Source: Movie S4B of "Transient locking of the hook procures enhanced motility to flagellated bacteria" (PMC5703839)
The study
The authors film fluorescently labelled flagella of bacteria swimming in restrictive media (soft agar, or a water-based liquid crystal) to learn how cells change swimming direction. The flagellar motor can turn counterclockwise (CCW) or clockwise (CW). Direction is inferred from filament shape: a 'normal' left-handed helix means CCW; right-handed 'curly' or 'semi-coiled' helices, differing in pitch and diameter, mean CW.

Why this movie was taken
It is one of several examples of Salmonella strain EM800, which makes only one flagellum, in about 12 wt% DSCG liquid crystal. This medium is aligned along one axis, and bacteria in it were already known to swim in straight lines. Green is the maleimide fluorophore on cysteine-modified flagellin (fluorescence microscopy, 100x oil objective). Single panel; the clock runs from 0.00 to 7.44 s over 249 frames (about 0.03 s each). No scale bar is visible. The circular-arrow icon at lower left is not explained; it probably marks the authors' reading of rotation direction.

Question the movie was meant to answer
What happens to the filament's shape and position, and to the cell's movement, around changes in motor rotation?

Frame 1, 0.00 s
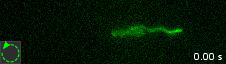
This Salmonella cell swims with a single flagellum: a rotary motor in the envelope turns a flexible hook, which turns a helical filament built from thousands of flagellin subunits. In Salmonella generally, CCW rotation keeps the filament as a left-handed normal helix that pushes the body ahead of it. Binding of phosphorylated CheY switches the motor to CW, and the reversed torque can snap the flagellin lattice into right-handed curly or semi-coiled forms. With only one flagellum, no bundle can mask these changes. The aligned liquid crystal favours travel along one axis and should resist the reorientation of an ordinary tumble, so the experiment asks how a motor switch changes direction here.

At the start, the filament extends from one end of the cell body, roughly in line with it, and both probably lie along the liquid crystal's axis. The dye marks the filament as a thin line and also faintly outlines the broader body, probably through labelling of other surface thiols or retained dye. The filament carries about two shallow waves, each roughly half a body length long, which fits the normal form and CCW rotation. Handedness is not resolved, and a single frame cannot show whether the cell is being pushed body-first.

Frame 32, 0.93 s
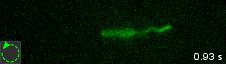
The motor is probably turning CCW, and the cell is swimming forward as a pusher: the body leads and the filament trails, which settles the direction the first frame could not show. The cell advances steadily by about a third of a body length in 0.93 s, with no pause or reversal. That is far slower than the many body lengths per second typical of Salmonella in water, probably because the liquid crystal is so viscous that the motor works under heavy load.

The filament keeps its two shallow waves, and its bends travel steadily from the body toward the tip, completing five to six turns per second. Waves that run outward push fluid backward and so drive the body ahead, as a left-handed helix does when turned CCW. In water, E. coli filaments turn at about 100 per second [PMC7522084], which again points to a heavily loaded motor. The body's slight tilt levels out while the filament swings the other way, perhaps a slow wobble as the body counter-rotates. Nothing suggests a switch to curly or semi-coiled form.

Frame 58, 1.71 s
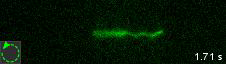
The motor keeps turning in one direction, probably still CCW, but it hesitates once. Near 1.23-1.32 s the filament's outward-travelling waves stand still for about 0.1 s and the cell slows slightly, then both resume in the same direction and form. This could be a brief motor pause or a load fluctuation; the movie cannot separate them. Overall the cell continues as a body-first pusher and gains about a quarter of a body length in 0.78 s, close to its earlier pace, because thrust and the liquid crystal's drag are in balance for most of the interval.

Outside that hesitation the bends run toward the tip at about five turns per second, with length and wave height unchanged, so the helix is turning without changing form.

The filament's mean line, angled to one side of the body by about 10 degrees near 1.2 s, swings back into line with it by about 1.7 s. The flexible hook probably lets this angle drift as body and filament counter-rotate, while the aligned medium may hold both near its axis. The body's heading hardly changes, so this is not a turn.

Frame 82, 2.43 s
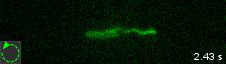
The motor probably keeps turning CCW, and the cell continues to swim body-first along the same line. It gains a little over a fifth of a body length in 0.72 s, matching its earlier pace. Body and filament move forward together at constant overall length, while the filament's two shallow waves keep running from the body toward the tip at about five turns per second. The helix is therefore still rotating in what looks like the normal form, with no sign of a switch.

What changes is the body's angle: from about 1.75 s its flagellated end drifts to one side and its leading end to the other, reaching about 5 degrees near 2.3 s, while the filament leans the opposite way. The pair last stood like this at the start, so one full swing takes about 2.3 s, during which the filament makes about twelve turns. The path does not bend with this tilt, so it is probably a slow wobble as the body counter-rotates about an off-axis filament, with the hook flexing between them. The aligned medium may be what keeps travel straight despite the wobble, though this movie alone cannot test that.

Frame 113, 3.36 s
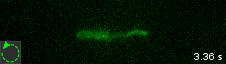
The motor is probably still turning CCW, but it nearly stops once during this interval. From about 2.85 to 3.03 s the filament's two waves freeze in place and the cell slows to well under half its pace; then the waves run outward again at about six turns per second and speed recovers. The filament does not change form, so this is a pause rather than a completed switch. Whether the motor itself idled, flickered briefly, or met extra resistance in the liquid crystal cannot be told. The simultaneous slowing supports the reading that wave travel drives the cell. Despite the pause the cell stays body-first on the same line and gains between a quarter and a third of a body length in 0.93 s.

The body's tilt reverses. Its flagellated end, which had ridden to one side, levels out by about 2.9-3.0 s and lies slightly to the other side by 3.36 s, while the path stays straight. This strengthens the wobble explanation: a body counter-rotating about an off-axis filament should swing both ways. The outer filament meanwhile sits to the opposite side of the body's rear, so the hook probably bends to join the two. The filament's dimmer inner stretch at the end is probably a turn out of focus, not a change of form.

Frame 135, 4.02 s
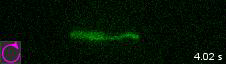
The motor has probably just switched from CCW to CW. Until about 3.78 s the waves run outward at about six turns per second; then they stop travelling and almost stand still for the rest of the interval, while forward speed drops to roughly half until about 3.96 s. The authors' rotation icon changes between 3.93 and 3.96 s, nearly 0.2 s after the waves stall, so the motor had probably already paused or begun to reverse. The cell still moves body-first and gains about a fifth of a body length over the 0.66 s.

By 3.99-4.02 s the filament begins to change form. Its inner half, next to the body, has straightened, while the outer half still carries a broad bend, and the tip has drawn slightly closer. This is the pattern expected if reversed torque, entering through the hook, converts the flagellin lattice near the body first, although the inner half's new helix is not yet resolved. A left-handed normal helix turned CW would pull the body backward; no backward movement is visible, and the cell is already picking up speed by 4.02 s.

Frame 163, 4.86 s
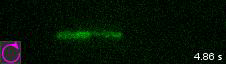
The motor is probably now turning CW, yet the cell keeps swimming body-first with no visible stop or reversal. It covers just over two-fifths of a body length in 0.84 s, about 1.4 times its CCW pace. A left-handed normal helix turned CW would pull the body backward, so unbroken forward travel suggests that the flagellin lattice has snapped into a right-handed form, which pushes when turned CW.

The filament's shape fits this. The last broad bend, confined to the outer half, is gone by about 4.11 s, roughly 0.15 s after the icon change, so the conversion ran from the body toward the tip in about 0.1 s. Over the next 0.3-0.4 s the filament draws in, ending about a seventh shorter, and from about 4.4 s it carries a fine ripple that runs outward at nine to ten per second. Outward waves mean the new helix pushes as the old one did. Curly is the likely form, because its small diameter and short pitch give such a narrow line; semi-coiled should look wider. Handedness is not visible, so this rests partly on the authors' icon. The body meanwhile swings back through level, probably continuing its slow wobble.

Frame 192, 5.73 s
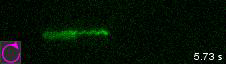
The motor is probably still turning CW, with the filament in a right-handed form that keeps pushing the body. The cell advances, without pausing or backing up, by about two-fifths of a body length in 0.87 s. The faster pace after the switch therefore persists, about 1.4 times that of the CCW run. The filament's ripple now runs outward at about ten turns per second, nearly double the CCW rate, so the extra speed comes from faster rotation: the advance per turn is actually smaller, by about a quarter. A slimmer helix probably meets less rotational drag, letting a heavily loaded motor spin faster at similar torque.

The filament stays narrow and constant in length. From about 5.4 s its fine, tight ripple becomes clearer, with a repeat just over half that of the earlier broad waves and much lower height. This matches curly well: curly filaments in E. coli have a pitch of about 1.3 micrometres against 2.5-3.0 for normal, and a smaller radius [PMC7522084]. Handedness is still unresolved.

The body tilts to the other side by about 5.2 s, with the filament lying along one side of its rear, so the slow wobble continues after the switch.

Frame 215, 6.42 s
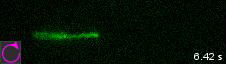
The motor is probably still turning CW, and the right-handed filament keeps pushing the body ahead. The cell gains nearly three-tenths of a body length in 0.69 s without a pause or reversal. This is close to the pace since the switch and still faster than the CCW run, so the speed gain looks sustained rather than a brief surge.

The filament stays behind the body as a narrow line of constant length. Its fine ripple keeps running outward at about ten turns per second, and the two broad waves do not return. A stable curly form under continued CW torque fits best: the short repeat is clear, though handedness remains unresolved.

The body's tilt reverses: its flagellated end swings back through level near 6.2 s and lies to the other side by 6.3-6.42 s, making a shallow bend with the filament. The two-way wobble seen during CCW rotation therefore continues after the switch, probably through hook flexing, while the path stays nearly straight along the original line.

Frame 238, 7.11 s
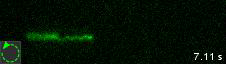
The motor has probably just switched back from CW to CCW, as the authors' rotation icon reverses between 7.08 and 7.11 s. Until about 6.97 s the cell swims body-first near its post-switch pace, and over the whole interval it gains more than a quarter of a body length. The filament stays narrow, its fine ripple running outward at about ten turns per second, still consistent with curly under CW torque.

The switch announces itself slightly before the icon. From about 6.97 s the body slows, and from about 7.02 s the ripple nearly stops travelling, as the broad waves did before the first switch. The motor has probably paused or begun to reverse. A right-handed filament turned CCW should pull the body backward, yet the leading end still creeps forward. The filament's tip meanwhile edges away from the body, so the filament is lengthening, perhaps the first relaxation of the curly lattice.

The two broad waves have not returned by 7.11 s, so recovery of the normal helix is not yet visible. The angled filament levels and dims near the body, probably through hook flexing or a turn out of focus.

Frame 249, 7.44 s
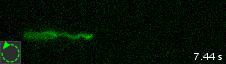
The motor is probably now turning CCW, and the flagellin lattice is returning to the left-handed normal form, again starting next to the body. By 7.26-7.29 s a broad bend appears in the filament's inner half while the outer half still looks narrow, and by 7.38-7.44 s broad bends occupy the whole filament. They run outward at roughly six turns per second, as in the earlier CCW run. Recovery therefore appears about 0.15-0.3 s after the icon change, probably because torque reaching the filament through the hook must overcome the right-handed lattice stretch by stretch. The filament also lengthens by several percent more, as expected if curly gives way to normal.

The leading end gains just under a tenth of a body length in 0.33 s, slower than during CW rotation and somewhat below the earlier CCW pace. The body advances while the tip hardly moves, because the filament is lengthening between them.

Across both switches the filament stays behind the body, its waves only ever run outward or stand still, and travel direction never visibly reverses. In this cell, the change of helix form probably offsets the change of rotation, so forward thrust persists.

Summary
This *Salmonella* cell swims with one flagellum: a reversible motor turns a hook and helical filament, and the flagellin lattice can change form when torque reverses. From 0 to about 3.8 s the cell is pushed body-first at roughly 0.3 body lengths per second, while two shallow waves, each about half a body length long, run from body to tip at about five turns per second, as expected of a normal helix turning CCW. Rotation hesitates briefly near 1.25 and 2.9 s, and the cell slows with it. At about 3.78 s the waves stall; the authors' icon changes, apparently to CW, between 3.93 and 3.96 s. The filament straightens from the body outward by 4.11 s and becomes a narrow, shorter line with a fine ripple, probably curly, running outward at about ten turns per second. The cell keeps its heading and moves faster, near 0.45 body lengths per second, until about 6.97 s. The ripple stalls near 7.02 s, the icon reverts between 7.08 and 7.11 s, broad waves return next to the body from 7.26 s and along the whole filament by 7.38-7.44 s, and the cell still advances. The flexible hook probably lets the body wobble throughout, while the aligned medium may keep the path straight.

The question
The movie answers this largely. Position and movement are clear: the filament trails at 0.00, 2.43, 4.02, 6.42 and 7.44 s, and the cell keeps its direction through both inferred switches, slowing briefly at each but never backing up or turning. The shape change is clear too: broad waves before 3.96 s, a ripple with just over half that repeat and much lower height from about 4.4 to 7.1 s, broad waves again at 7.44 s. Normal to curly and back fits best; curly and normal pitches in *E. coli* differ by about twofold [PMC7522084]. Waves run outward in both states, so the filament pushes in both. Nothing resembles a wide, short, semi-coiled filament. Rotation sense and handedness are not directly visible, so the mechanism still relies on the icon.

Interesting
First, the cell swims about 1.4 times faster in the presumed CW state because the filament turns nearly twice as fast; each turn carries it less far. A slimmer curly helix probably meets less rotational drag, so a motor at similar torque spins it faster. The rates are fairly certain, the cause is not. The companion movie S4A also shows faster swimming while its icon marks CW. Many cells could be tracked through repeated switches while measuring rotation at high speed.

Second, at both switches rotation stalls roughly 0.1-0.2 s before the icon changes, and the new form then spreads from the body toward the tip within about 0.1-0.15 s. Torque entering through the hook may convert the lattice stretch by stretch. The order is visible in both switches, but these are only two events at 0.03 s per frame. Faster imaging with an independent rotation readout, at several DSCG concentrations, would test it.

Third, the body tilts both ways in both rotation states, with a period of about 2-3 s, while the path stays nearly straight. Hook flexibility and body counter-rotation may produce this wobble while liquid crystal elasticity holds the heading. The tilting is clear, the mechanism is a guess. Hook-stiffness mutants could be compared in aligned DSCG and an unaligned fluid of similar viscosity.

